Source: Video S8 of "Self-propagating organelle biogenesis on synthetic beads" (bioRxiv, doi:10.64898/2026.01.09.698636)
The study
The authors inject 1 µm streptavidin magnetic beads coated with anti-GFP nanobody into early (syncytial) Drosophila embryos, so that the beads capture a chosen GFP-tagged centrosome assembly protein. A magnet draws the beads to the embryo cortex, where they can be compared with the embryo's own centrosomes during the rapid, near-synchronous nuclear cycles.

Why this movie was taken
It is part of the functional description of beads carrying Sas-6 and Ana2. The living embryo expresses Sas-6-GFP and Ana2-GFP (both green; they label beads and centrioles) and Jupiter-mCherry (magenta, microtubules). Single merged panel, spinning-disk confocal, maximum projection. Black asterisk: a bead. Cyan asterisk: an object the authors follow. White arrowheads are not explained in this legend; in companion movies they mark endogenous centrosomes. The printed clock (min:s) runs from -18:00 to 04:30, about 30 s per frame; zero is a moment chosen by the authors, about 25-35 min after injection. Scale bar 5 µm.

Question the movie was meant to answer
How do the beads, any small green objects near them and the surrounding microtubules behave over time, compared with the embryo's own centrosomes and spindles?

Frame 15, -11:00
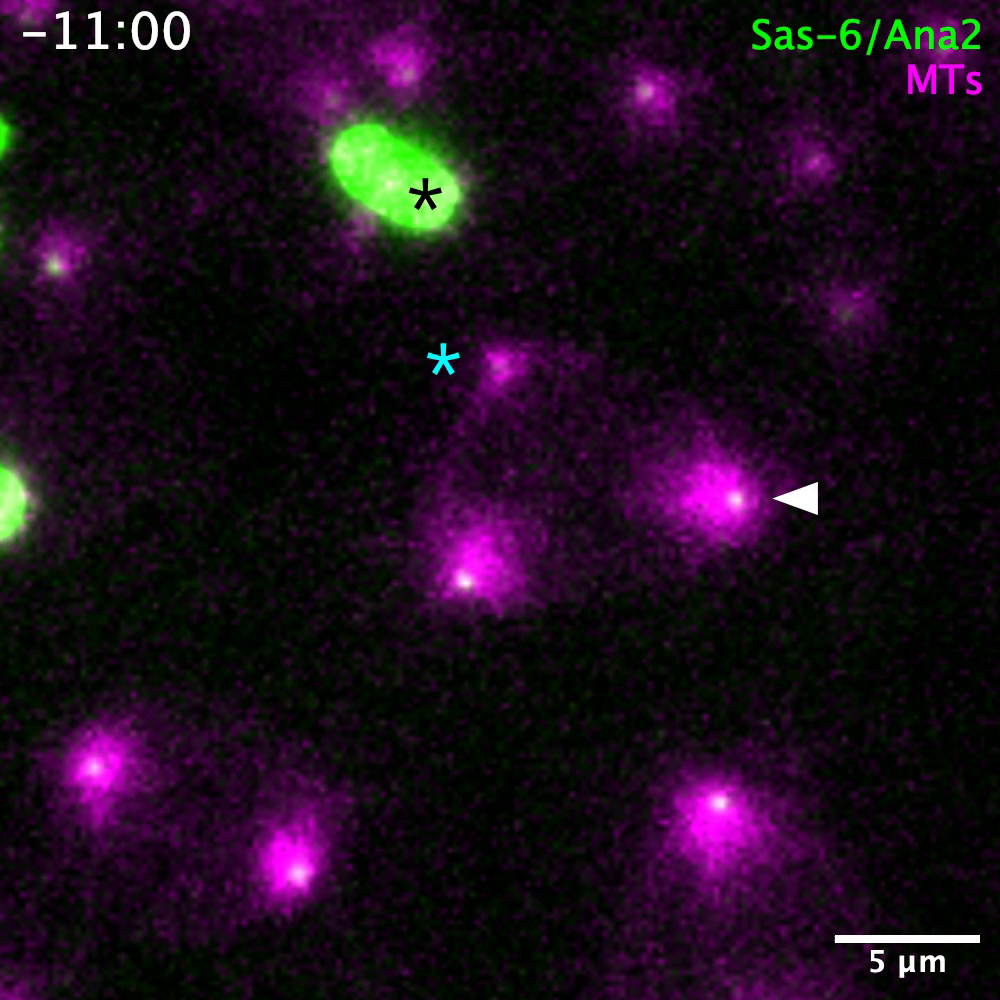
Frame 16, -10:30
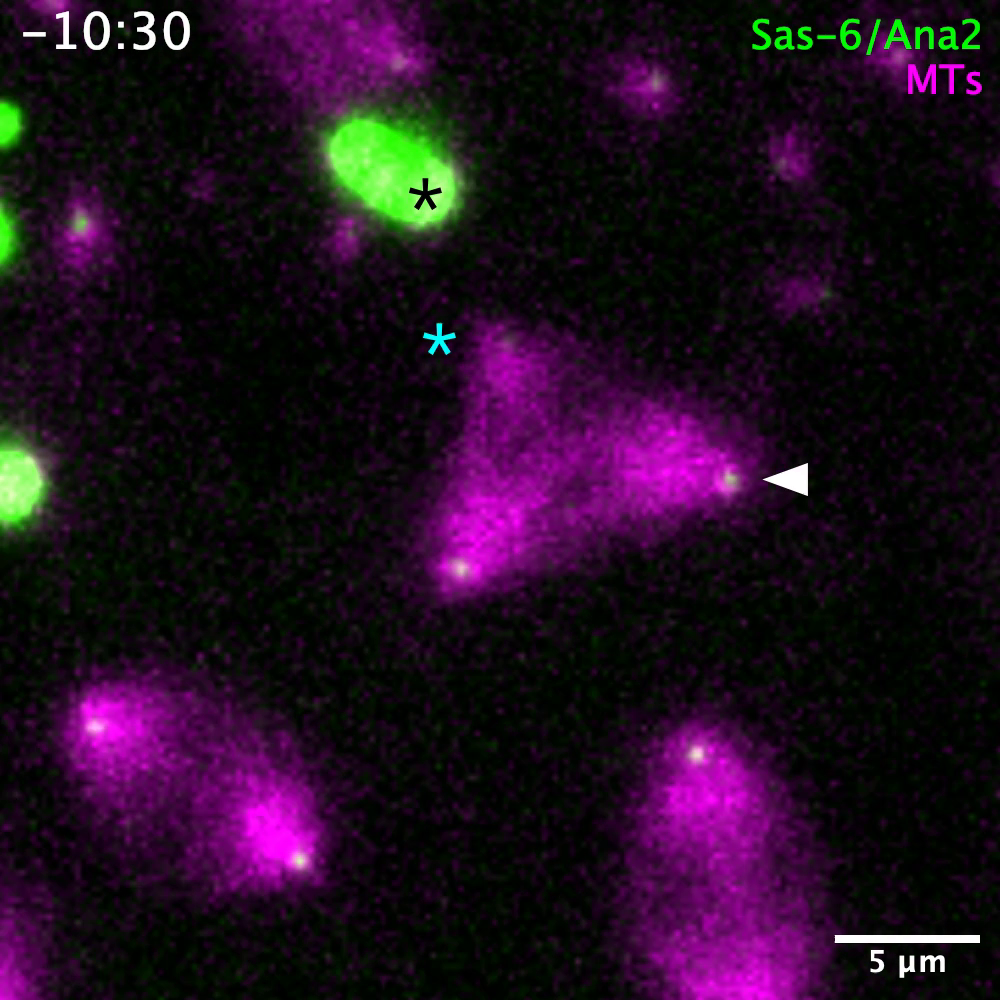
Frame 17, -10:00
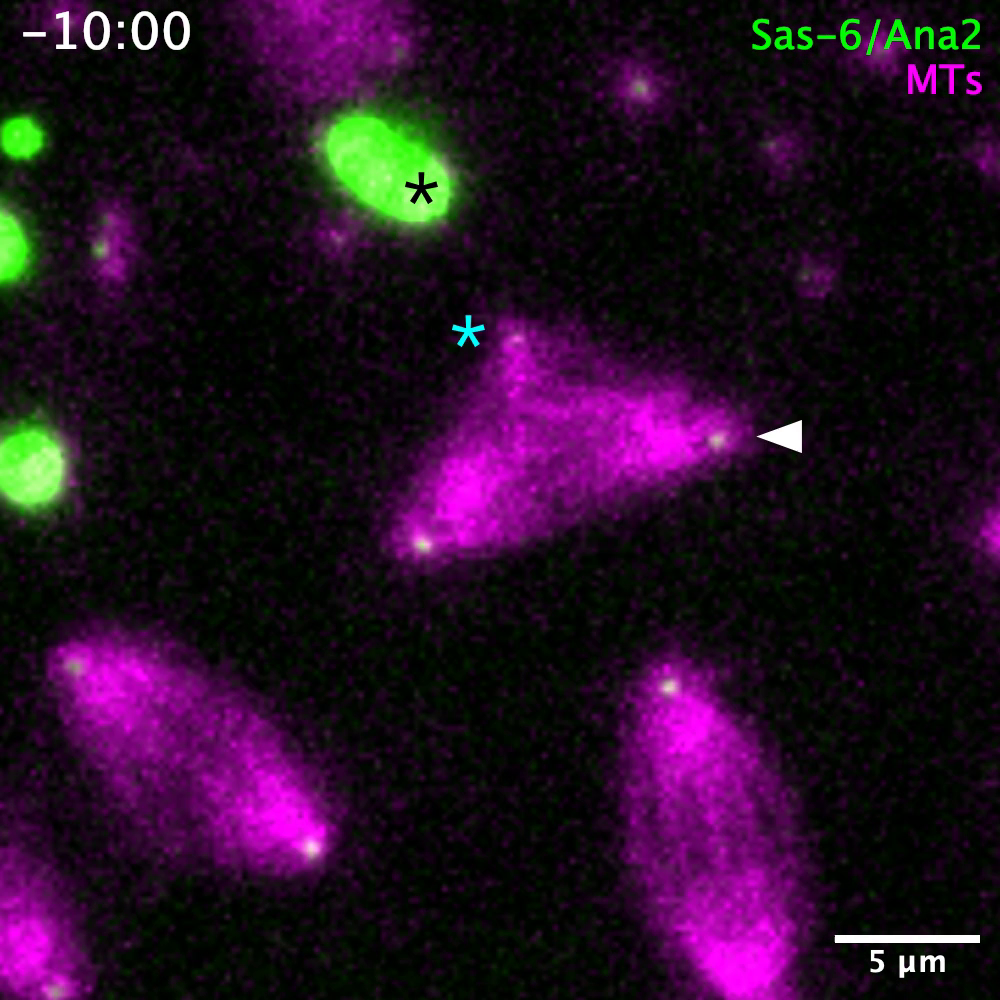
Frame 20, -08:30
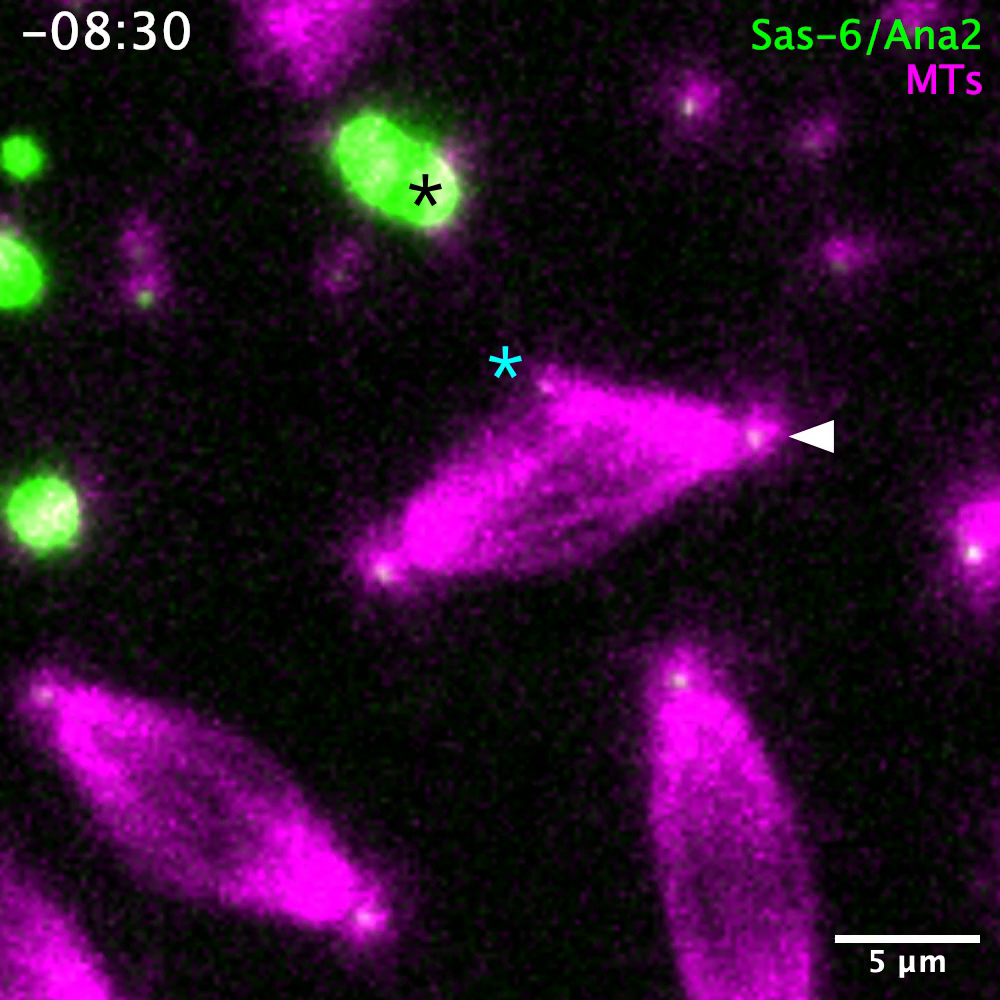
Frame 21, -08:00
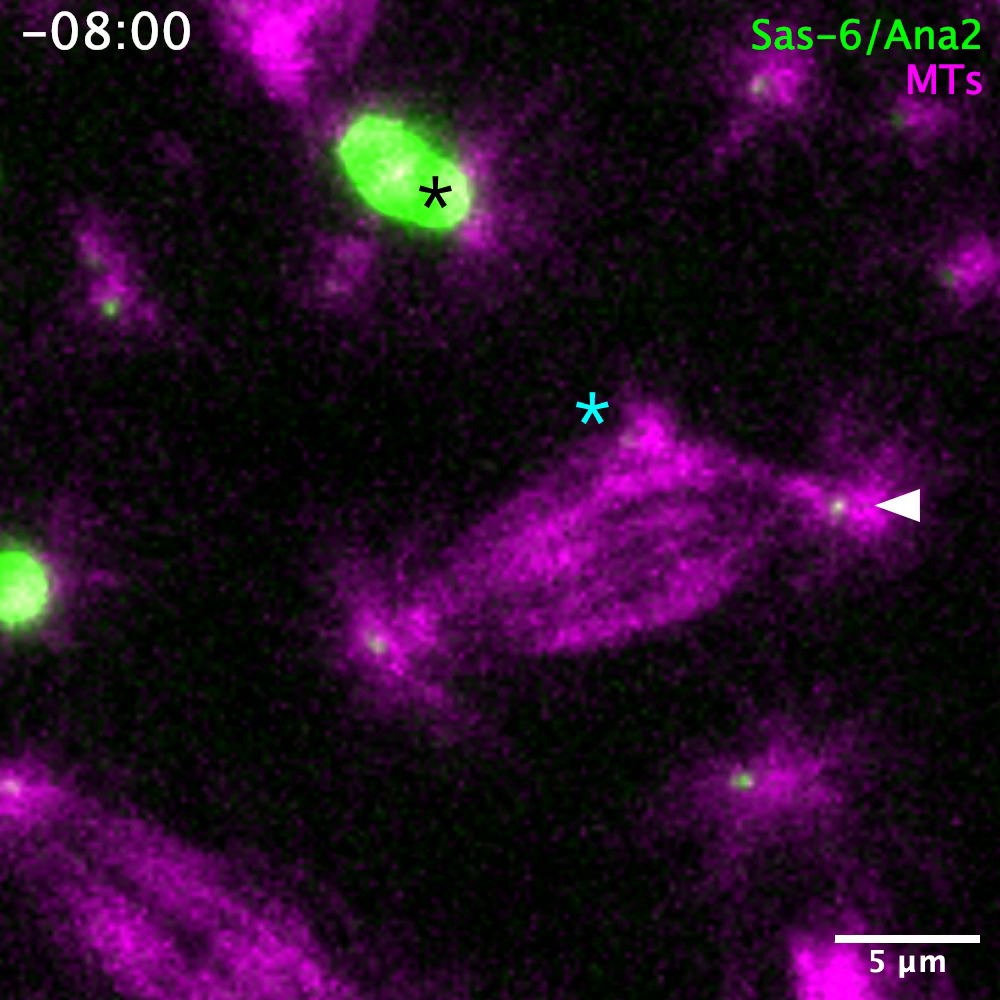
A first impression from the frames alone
A bead-released body splits in two on the centrosome schedule without joining a spindle. Seen: a focus with its own microtubules leaves the bead edge around -13:00, stays free through mitosis, then resolves into two foci from -06:30. These part from about 0.6 to 2 µm with separate microtubule clusters, in step with endogenous pairs. Inferred: licensing to split comes from the cytoplasmic clock and does not need a spindle or nucleus. This would be strong evidence that a bead can seed a duplicating, centriole-like structure.

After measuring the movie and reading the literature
Bead-born particle splits in step with centrosomes
One small microtubule-organising particle that came off a protein-coated bead in a fly embryo split in two within about half a minute of the embryo's own centrosomes, with no spindle visibly attached, which is what the paper already reports for such particles.

What cannot be tested comes first. The movie is a projection, nuclei are unlabelled, the body is about 3 µm from the top edge, and nothing perturbs the clock. The causal claim therefore stays open.

The observation itself is real, for one body. Microtubules thicken on the right rim of a Sas-6/Ana2 bead pair, and at -13:00 a compact green dot with its own aster sits beside it. It is followed as one spot through mitosis, 7-9 µm from any large spindle in view. At -07:00 it elongates; at -06:30 it is two near-equal dots about 0.6 µm apart, reaching 2.1 µm at -04:30, with two microtubule clusters.

Three of three endogenous pairs in the field split about 30 s earlier, so 'in step' holds to one frame. They also part further: 4.8-6.2 µm against 2.05 µm at the same time. Of five free particles followed, one splits cleanly, three do not, including the one the authors mark, and one dim particle becomes an ambiguous pair. A further unequal pair at the left edge parts during mitosis. Those last two speak against a strict schedule or a strict brightness rule in this movie.

The event repeats in 3 of 3 positive movies: 5 of 6 scored particles in S4, the boxed one in S5, and several uncounted in S6. In the one Plk4-depleted movie, beads organise microtubules and spindle poles but no released splitting body was seen.

The best explanation is an ordinary, unmarked CLiP that duplicated and disengaged. An overlap is unlikely, given ten frames as one dot. A stray endogenous centrosome hidden by bead glare is not strictly excluded.

The first reader's inference is partly supported. This body had no visible spindle attachment. Independence from nuclei is untested, because cycling nuclei surround it and the authors say the oscillator is organised around nuclei and centrosomes. That beads seed duplicating structures is the paper's main claim (Fig 3B,C; Fig S3). Duplication of endogenous centrosomes apart from nuclei was known from gnu embryos, and without mitotic cycling from cyclin-depleted embryos.

The finding is correct but already reported. The residue, that free pairs may stay closer together, rests on one pair here and five in one S4 frame, where one endogenous pair nearly overlaps them, and the S5 legend already notes later separation.

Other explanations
1. Orphan endogenous centrosome passing under the bead: about 8%. For: bright and behaves like one; bead glare could hide it. Against: rim microtubules build up first (f9-10), and its first green value is 53 against 64-101 for four endogenous dots at f11; the last point is weak, as it reaches the endogenous range by f20.
2. Two bodies overlapping in projection: about 3%. Against: ten frames as one dot, then near-equal halves at the scheduled time. For: an unequal pair at the left edge (19 and 80 at f18) parts during mitosis, 1.3 µm at f18 to 1.9 µm at f22 (coordinates in a check, view), and the dim pair below the bead is 1.7 µm apart as soon as it resolves. Off-schedule or chance pairs do occur here.
3. Aggregate breaking at random: about 1%. Against: timing, near-equal halves and repeats.
4. Display or compression artefact: negligible.

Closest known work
Nearest: the source preprint 10.64898/2026.01.09.698636 (opened): same beads, same particles, same synchrony. What is left as new: nothing beyond this being an unmarked instance.
PMC10911390 (opened, passages): centrosomes duplicate and divide apart from nuclei in gnu embryos and explants. Differs: endogenous centrosomes, interphase arrest, no beads.
PMC7327525 (opened, passages): Plk4 oscillation drives centriole duplication after mitotic cyclin knock-down and is normally phase-locked by the cell-cycle oscillator. Differs: endogenous centrioles, intact nuclei.
PMC1885955 (opened, passages): overexpressed Sas-6, Sak or Sas-4 gives de novo centriole-like bodies in unfertilised eggs, none seen dividing. Differs: no bead, no cycling cytoplasm.
PMC7328145 (abstract only): Sas-6/Ana2 particles, described as not centrioles.

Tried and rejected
The cyan particle and the two right-hand particles stay single in this window, so the body meant is the bright dot heading up and right. A low-threshold spot search was swamped by noise and label edges and replaced. Automatic pairing for endogenous dots picked arrowhead overlays and was replaced by seeded peaks; some partner peaks there lie close to arrowheads, but positions agree with the green view. The f14 spindle distance (25.6 µm) was dropped because spindles had not formed. A rule 'bright splits, dim does not' within this movie was dropped: the dim pair below the bead goes against it, and the three single particles reach 51-79 by f28 unsplit. The first draft's comparison values for endogenous brightness (80-114 at f11, 67-78 at f20) were wrong and are corrected to 64-101 and 46-78.

